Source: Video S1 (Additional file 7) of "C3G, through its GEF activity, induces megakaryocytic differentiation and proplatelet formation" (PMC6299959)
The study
The authors ask whether C3G, an activator of Rap1 GTPases, has a role in megakaryocytes, the bone marrow cells that make platelets. They use cell lines and transgenic mice expressing C3G, or a mutant lacking its catalytic domain, in megakaryocytes and platelets, with wild-type controls.

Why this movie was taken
It is a representative recording used to measure megakaryocyte motility. Marrow flushed from mouse femurs was cut into 0.5-1 mm sections and kept at 37 °C in buffer with 5% mouse serum. Cells at the explant periphery were filmed on an inverted microscope, one image every 10 min for 6 h (37 frames). Single grey transmitted-light panel; no fluorescence is evident. Coloured circles, numbers and lines are tracking overlays, one colour per tracked cell, not stains. The genotype of this explant is not stated; no scale bar or clock is visible in the frames supplied.

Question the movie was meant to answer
What do individual megakaryocytes at the explant periphery do over time, and how much, if at all, do their positions change?

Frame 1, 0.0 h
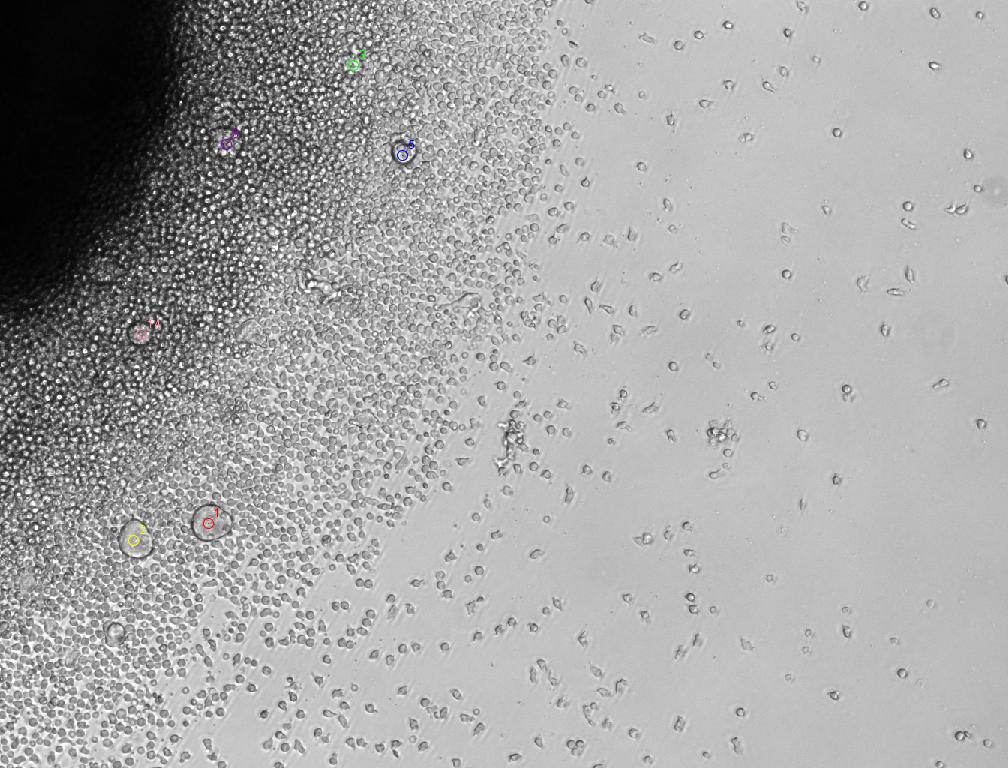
Megakaryocytes are giant polyploid cells that normally sit against marrow sinusoids and extend proplatelets through the vessel wall to release platelets. Moving to that site requires them to grip and let go of matrix, and C3G is suspected to matter because the Rap1 it activates controls integrin adhesion and the actin cytoskeleton in platelets and other blood cells. Here they have lost the vessel, blood flow and the bone-marrow architecture that would guide them, so the recording tests how far they travel from a cut explant at 37 °C.

The marrow fragment is still a core too thick for light to pass, and small haematopoietic cells have spilled from it into a crowded apron that thins to scattered single cells. Among them, cells 1 and 2 stand out as megakaryocytes, about four times as wide as their neighbours, while the other marked cells lie nearer the core, some hard to make out among the packed cells. Cells 1 and 2 are rounded or slightly oval with smooth edges and no visible proplatelets. Not every large body is so quiet: a knobbly, refractile mass lies just beyond the apron's front and another large cell trails a process within the apron, and these may be megakaryocytes already deformed by cutting or by remodelling. Many outlying small cells are elongated, which suggests crawling leukocytes. Any later displacement could be active migration or passive pushing by this settling, spreading crowd.

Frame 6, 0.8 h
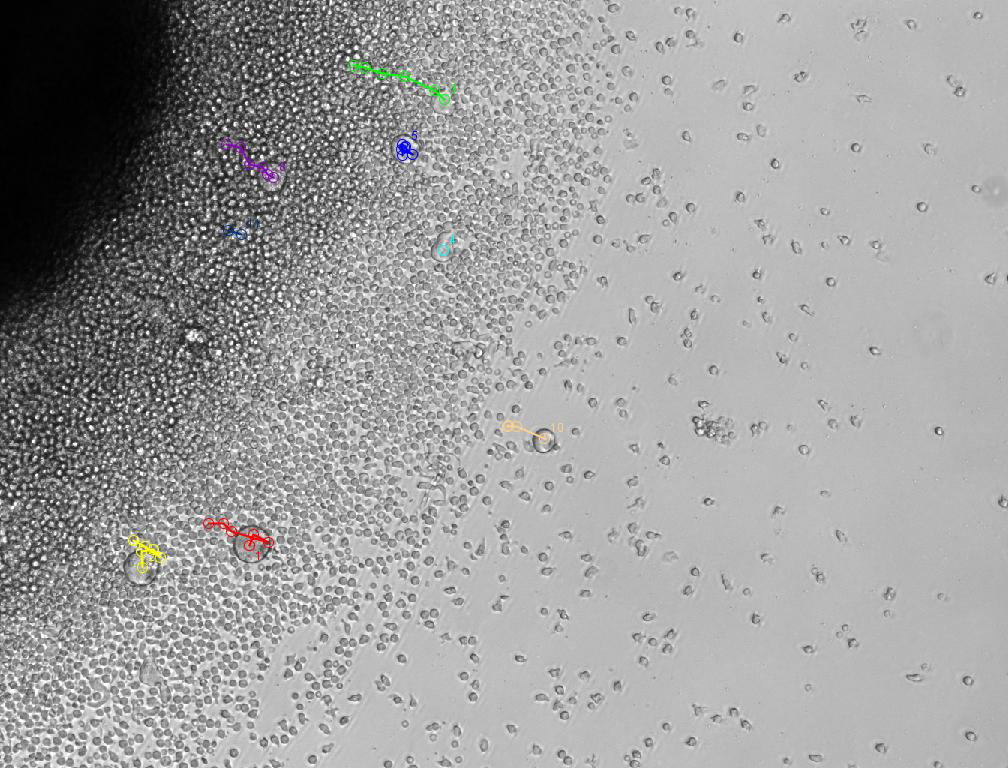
A megakaryocyte at the apron's front pulls itself into a sphere while the marrow goes on shedding cells around it. The knobbly mass seen there at the start gives way by 0.2 h to an angular cell with a projecting arm, and by 0.3-0.5 h a smooth round cell, cell 10, occupies the spot. They are probably one cell that withdrew its limbs, as actomyosin contraction could do, so rounding here need not mean an unstarted cell.

The small-cell apron has widened and its front has advanced, while a clump of cells beyond it has barely moved, so a shift of the whole field does not explain the displacement. Cells 1 and 2 moved outward for the first 0.3-0.5 h, then partly backtracked. Cell 1 ends roughly one of its own diameters from its start. A tracked cell deeper in the upper apron covered about twice that distance on a fairly straight path, whereas cell 5 only jittered in place.

The common outward direction fits passive carriage by the spreading crowd, but the reversals and cell 5's stalling suggest that local jostling, adhesion or some active crawling also matters. Cell 5 may be anchored to the substrate. Cells 1 and 2 remain rounded, with no visible leading edge or proplatelets, so displacement alone does not show crawling. Cell 10, now at the apron's thinning edge, made most of its outward move in the last 10 min.

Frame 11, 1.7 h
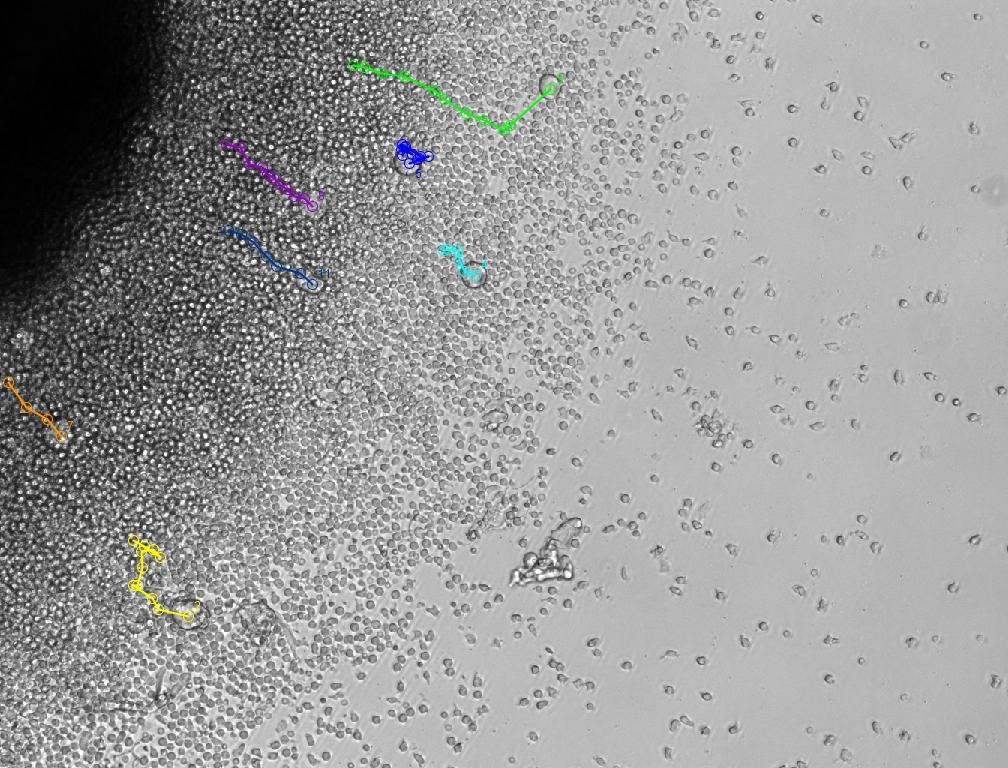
Megakaryocytes near the apron's edge are now remodelling, and the first fine branching shafts appear. A large cell in the thinning edge spreads thin, angled threads by 1.2-1.3 h, which look like proplatelets; cytoplasmic tearing could look similar, and no platelet is seen to detach. Cells 1 and 10 become ragged or angular by 1.5 h, just after their tracks stop, and cell 2 looks irregular by 1.7 h. This could be remodelling towards proplatelets, spreading or rupture. By 1.5 h a separate many-lobed refractile mass has appeared at the front, and by 1.7 h it touches an angular body that lies where cell 10 stood, so cell 10 probably persists beside it rather than forming the mass.

The two cells deep in the apron and the newly tracked cell 7 advance along nearly parallel outward paths as the crowd's front spreads, which fits passive carriage but also separate cells dispersing down the same gradient of crowding. Cells 1, 2 and 10 first shifted sideways along the apron together, suggesting a shared push, before cell 2 turned outward. Cell 4 jittered, then moved out, while cell 5 stayed almost in place, strengthening the case for anchorage. The fastest cell, in the upper apron, turned abruptly in the last 10 min, still smooth and round: active crawling, jostling or a tracking mislink could explain this.

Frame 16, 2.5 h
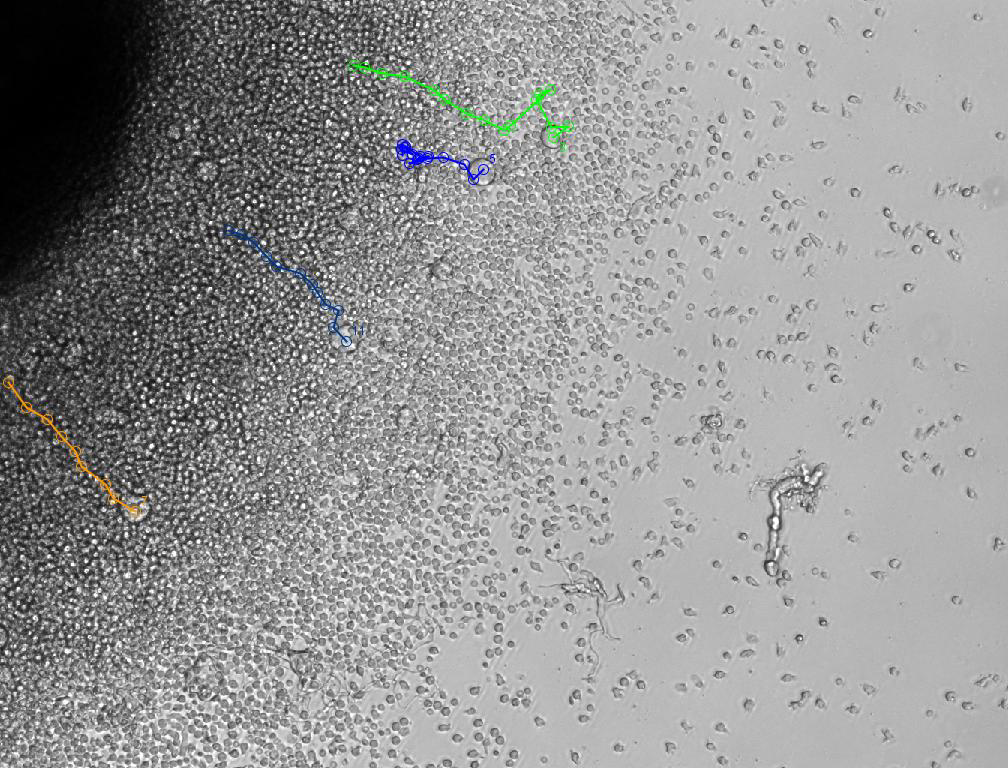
At least two megakaryocytes now draw out probable proplatelets, and both seem to be cells that were smooth and round an hour or so earlier. The angular body left where cell 10 stood stretches by 1.8 h, then puts out thin branching processes by 2.3-2.5 h. The ragged cell left where cell 1 was last tracked, at the lower edge of the apron, is surrounded by fine shafts by 2.5 h. If these are the same cells, rounding was a stage they could leave. Marrow explants commonly form proplatelets within hours [PMC12507435], extended by microtubules, but torn, dying cells could look similar, and no platelet release is visible.

The refractile mass splays into arms at 1.8 h, compacts at 2.0 h, and is a long strand with swellings and a fringe of threads by 2.3 h. It also travels far ahead of the apron while a nearby outlying clump hardly moves. Loose attachment and fluid drift are likelier than crawling.

Cell 5 leaves its station at about 2.0 h and moves outward, so any anchorage was temporary: it may have released its adhesions or been dislodged. Cell 7 keeps its steady outward path, whereas the fastest cell turns repeatedly and gains little. Cell 2 looks round again at 2.0-2.2 h, when its track ends, but it is still visible at 2.3-2.5 h and turning ragged once more.

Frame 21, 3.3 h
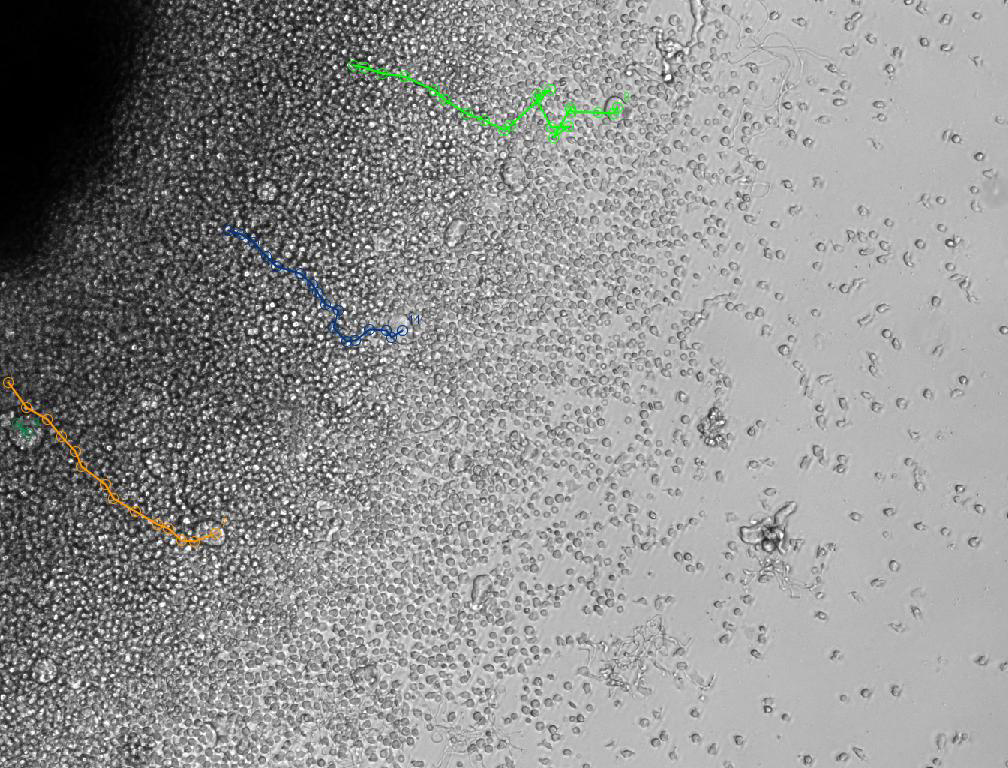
The megakaryocytes keep leaving the marrow at different rates, and fine processes become the clearest sign of remodelling. The few branches at cell 10's old position become a diffuse mesh of fine, beaded-looking threads. The shafts around cell 1's probable remnant reach outward through the lower edge by 2.7-3.0 h and then become hard to follow, and long looping filaments lie near the apron's upper edge, where a thick-limbed refractile cell arrives by 3.3 h. The fine threads resemble proplatelets, which microtubule sliding can lengthen, although cell breakdown remains possible and no release is resolved. The refractile strand folded within 10 min, then compacted into a clump fringed by threads; this weakens its reading as a steadily elongating proplatelet and could reflect retraction or collapse of a loosely held cell.

Cell 11 bends sideways from about 2.5 h and cell 7 near 3.0 h, after a long straight path. The bends come about half an hour apart, so a single push through the crowd is not shown; local obstacles or independent steering would serve as well. The fastest cell regains outward progress, then nearly stalls. Cell 5's track ends after 3.2 h, but a large oval cell remains at that spot, so loss of tracking need not mean death. A newly tracked cell near the core has begun with short steps.

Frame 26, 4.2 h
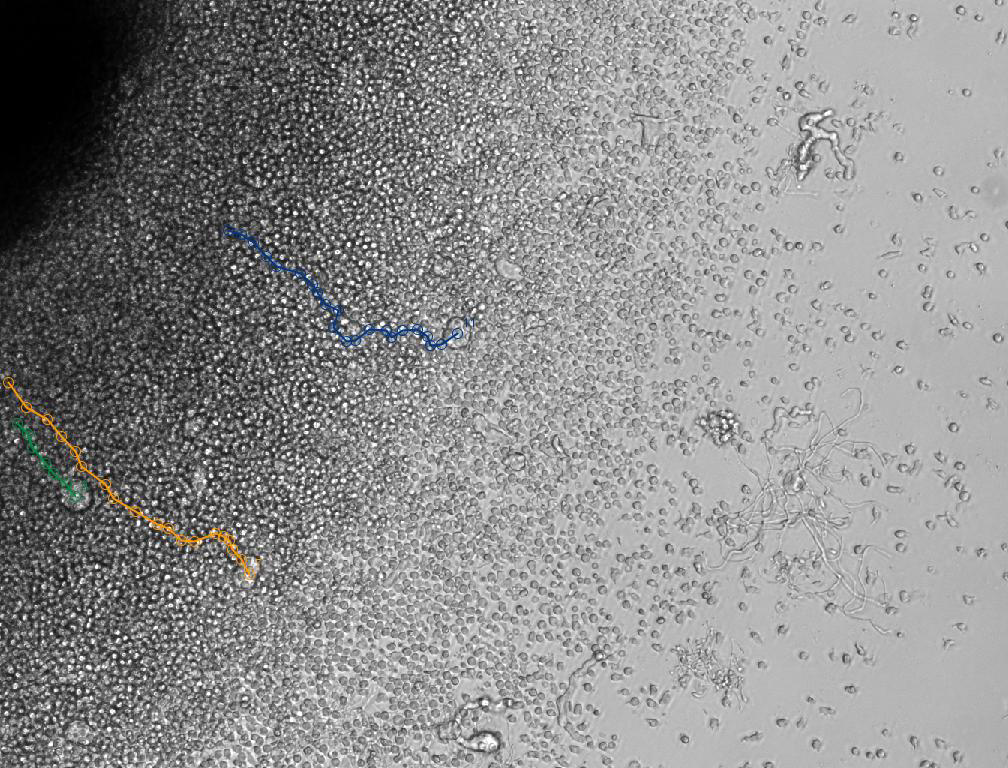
A megakaryocyte beyond the apron now makes the movie's clearest proplatelets. The refractile clump sends out a stout arm by 3.5 h, becomes ragged, then bursts into radiating branches from 3.8 h; by 4.2 h, long looping shafts surround a much smaller body. This corrects my suggestion of collapse: compaction was a passing stage before extension. Studies elsewhere show dynein-driven microtubule sliding elongating such shafts [PMC6194603], and cytoplasm flowing into them would explain the shrinking body here.

Megakaryocytes still among the small cells lose their round form too. The oval cell at cell 5's last position turns angular at 3.5 h and then small and refractile by 4.0 h. The fastest cell's track ends after 3.7 h, and a large cell there is angular at 3.8 h and drawn into stiff, curved arms by 4.2 h. As with cells 1 and 10, tracking stops about when roundness is lost, so the tracks mainly sample the rounded phase.

The second large cell off the upper apron thrusts out thick limbs, compacts at 3.8 h and re-extends, while others at the lower apron carry long tails; these may be earlier stages. The older thread mesh shrinks and turns granular, suggesting fragmentation or retraction, but no platelet release is resolved.

The cell near the core runs steadily outward, parallel to cell 7's old path. Cell 7 pauses until about 3.7 h, then turns outward, while cell 11 advances with small wobbles.

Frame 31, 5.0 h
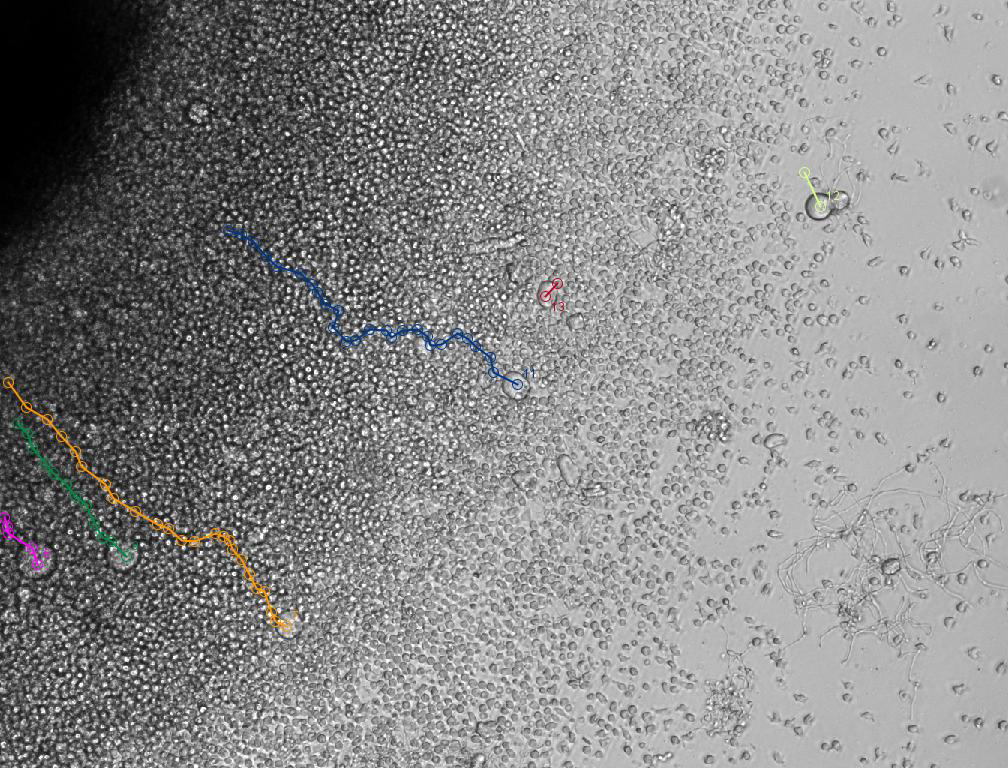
The clearest proplatelet-bearing cell appears to have nearly spent its cytoplasm. Its shafts spread into a thinner, partly broken-looking mesh around a small oval body less than twice as wide as the small cells, perhaps the residual nucleus. This fits late proplatelet formation, but degeneration is not excluded and no platelet is seen to detach. The body and mesh shift outward while the nearby clump stays put, which suggests drift of a loosely held cell.

The thick-limbed cell off the upper apron does the opposite. It draws in its limbs between 4.3 and 4.8 h and becomes two joined smooth spheres with fine threads attached. This weakens my suggestion that its thick limbs were an earlier proplatelet stage. It may be a reversible retraction, as at 3.8 h, or blebbing and death. A slimmer elongated cell beside the outlying clump also thickens by 5.0 h into a plump body with a short trailing process.

The megakaryocytes still tracked deep in the apron stay rounded and keep moving outward. Cell 11, cell 7 and the cell near the core run roughly parallel, and a newly tracked neighbour jitters until 4.7 h and then joins them. That shared direction fits carriage, but cells dispersing separately from the core would look the same. Cell 7 slows and wobbles late, while cell 13 makes only a short sideways shift.

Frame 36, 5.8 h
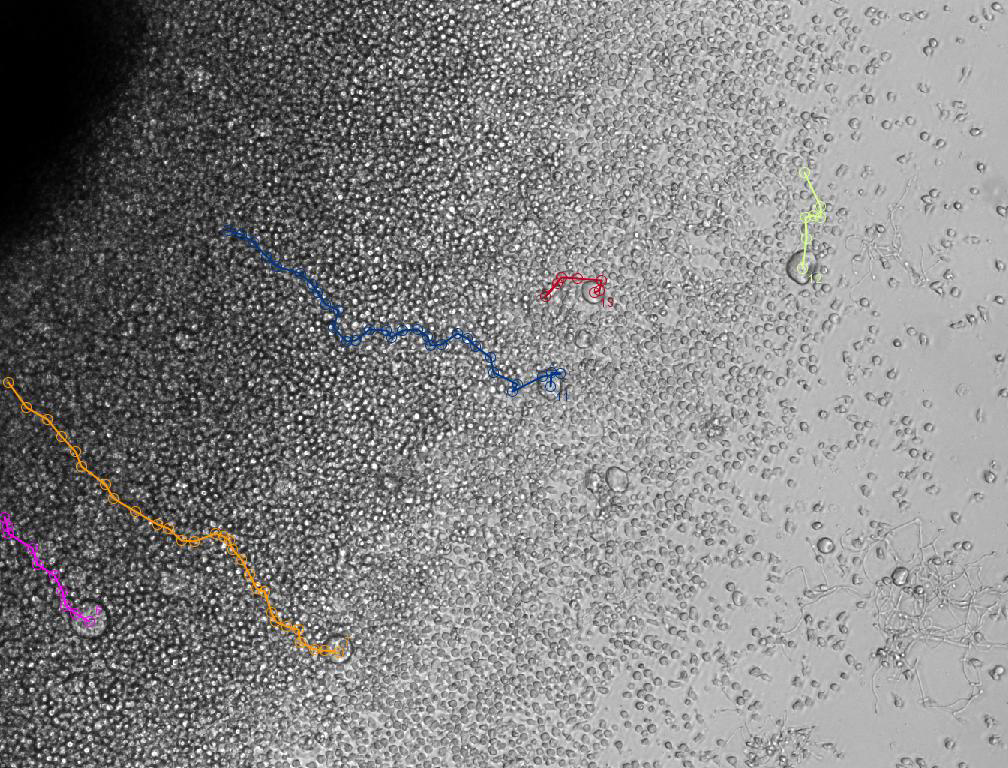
Two megakaryocytes at the apron's front now resolve into single smooth spheres. The second lobe of the thick-limbed cell, cell 12, shrinks against the main body by 5.3 h and is gone by 5.5 h. The slimmer cell beside the outlying clump loses its process and is round by 5.2 h. Two such endings favour reversible retraction over the fatal blebbing I considered, though viability is untested. At 5.2 h fine threads still meet cell 12's second lobe; by 5.3 h a tangle of them lies apart from it, possibly shed processes, but I cannot trace them to platelet release.

Both spheres move without a visible leading edge. Cell 12 slides sideways as the apron's front reaches it. The smaller sphere goes about six of its own diameters between 5.2 and 5.8 h through sparse cells while the clump beside its start stays put, so crowd pressure cannot be the whole explanation; weak adhesion and fluid drift are likely.

Cells 11 and 13 step outward together around 5.3-5.5 h, then hook back slightly by 5.8 h. But they moved in opposite directions from 5.0 to 5.2 h, so the brief match may be chance rather than shared pushing. Cell 7 and the cell nearest the core keep moving outward, still rounded. Their neighbour's track ends after 5.2 h, but the cell is still visible at 5.3 h before fading into the crowd, so it was probably obscured rather than lost.

The proplatelet mesh persists and drifts farther than its small body, so some shafts may no longer be attached.

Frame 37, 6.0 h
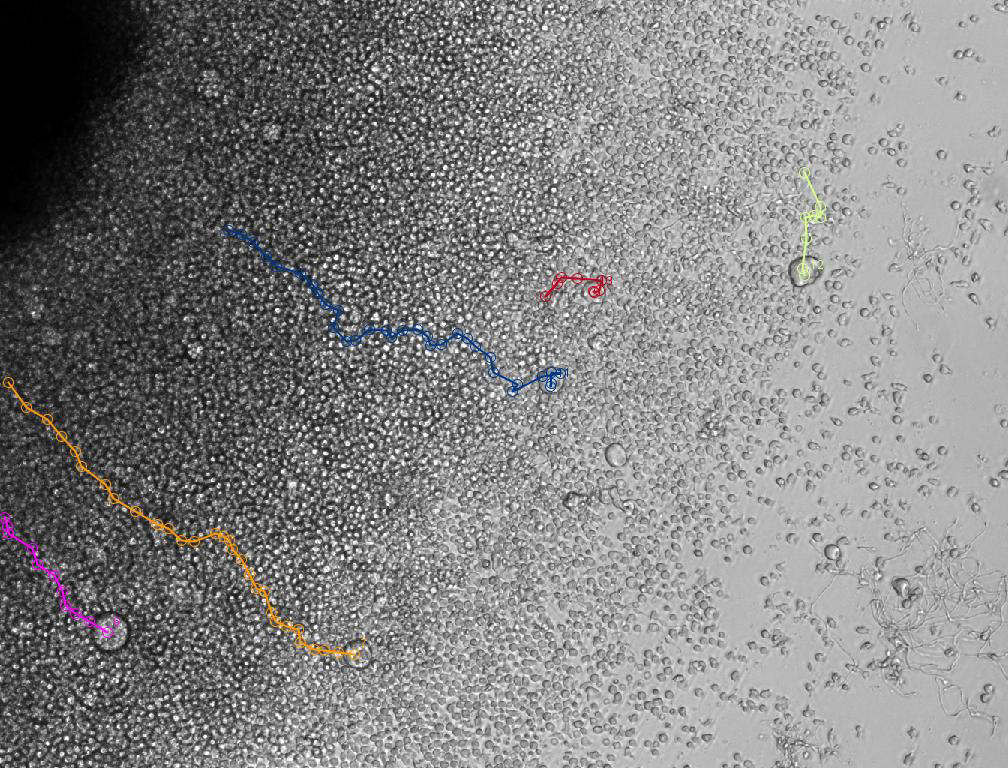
The megakaryocytes still in the apron move little in these last 10 min. Cell 7 and the rounded cell nearest the core each advance outward by about half a diameter, without visible leading edges, while cells 11 and 13 remain rounded and almost stationary. Over the movie cell 7 ends more than 15 diameters from its start, while cell 13's whole track spans only about two. Shared outward runs fit carriage by the spreading crowd, but the cells mostly turn and pause at different times, so track length alone measures neither carriage nor autonomous crawling.

Cell 12, the sphere at the apron's front, develops a bulge and a more angular outline, so its rounded state is not fixed; it may be re-spreading or deforming under contact. In the mid-apron, two large cells that were side by side separate: one stays smooth and oval, while the other, already granular, trails fragments, either remodelling or breaking up.

The proplatelet mesh persists as its small body turns irregular, consistent with cytoplasmic depletion or degeneration. The smaller sphere beyond the apron has drifted to the mesh's edge. Platelet release remains unproven.

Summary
Megakaryocytes leave the cut marrow within a spreading apron of small haematopoietic cells, without the vessels and flow that normally guide them to sinusoids and help them release platelets. Most tracked cells are rounded and shift outward, while cell 5 stays in place until about 2.0 h, perhaps through temporary adhesion. Shape changes run throughout: cell 10 probably forms from a limbed cell that rounds up by 0.3-0.5 h, fine branching threads appear at the apron's edge by 1.2 h, and the cells at cell 1's and cell 10's last positions put out probable proplatelets by 2.3-2.5 h. The clearest proplatelets radiate from one cell from 3.8 h; by 5.0 h long shafts surround a small body, as expected if cytoplasm has flowed into them, although degeneration is not excluded. Others do the reverse: cell 12 draws in thick limbs from 4.3 h and is one sphere by 5.5 h, and a slimmer cell rounds up by 5.2 h. Several deeper megakaryocytes stay rounded to the end. The spreading crowd may carry cells, but their turns are mostly not shared.

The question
Partly answered. The megakaryocytes do change position, very unevenly: cell 7 ends more than 15 diameters from its start and cell 11 roughly a dozen, whereas cell 5 stays within about one diameter up to 1.7 h and cell 13's track spans about two. Others extend probable proplatelets (1.2-6.0 h). The movie does not show how much movement is active: the apron's front advances a distance comparable to cell 11's displacement, and tracked cells show no clear leading edge. Yet small cells rearrange too much between 10-min frames for local flow to be read, and steps of different megakaryocytes are almost uncorrelated. Several tracks (cells 1, 5, 10 and the fastest cell) stop about when the cell loses its round form, so they mainly sample rounded cells. With genotype unstated and no control, the movie says nothing about C3G's effect.

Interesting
1. The most elaborate processes appear on megakaryocytes at or beyond the apron edge. Cells inside can also turn angular and send out short, curved arms (those at the last positions of cell 5 and the fastest cell, 3.5-4.3 h), but no such mesh is seen there. Crowding might restrain proplatelet formation, or simply hide it. Confidence is low to moderate. Label CD41 and tubulin, image in depth, and compare sparse with dense cultures.

2. Rounding looks reversible. Cell 10 probably goes from limbed to round (0-0.5 h), then to angular and branched (1.3-2.5 h); another cell compacts before extending long shafts; cell 12 retracts its limbs. Megakaryocytes may test and withdraw processes before committing, perhaps through a balance of actomyosin and microtubules. The shape changes are clear, but identity between frames, viability and mechanism are uncertain. Add a death dye and tubulin reporter, film faster, and inhibit myosin II or microtubules.

3. A newly rounded cell beyond the apron moves about six of its own diameters from 5.2 to 5.8 h, through sparse small cells and without a visible leading edge, while the clump beside its start stays nearly fixed. This suggests drift of a weakly attached cell rather than crowd pressure; confidence is moderate. Film every few seconds to minutes with tracer beads, subtract small-cell and fluid motion from megakaryocyte tracks, and block integrins to test adhesion's part; elsewhere, megakaryocytes lacking β1 and β3 integrins detach more readily from marrow explants [PMC12507435].

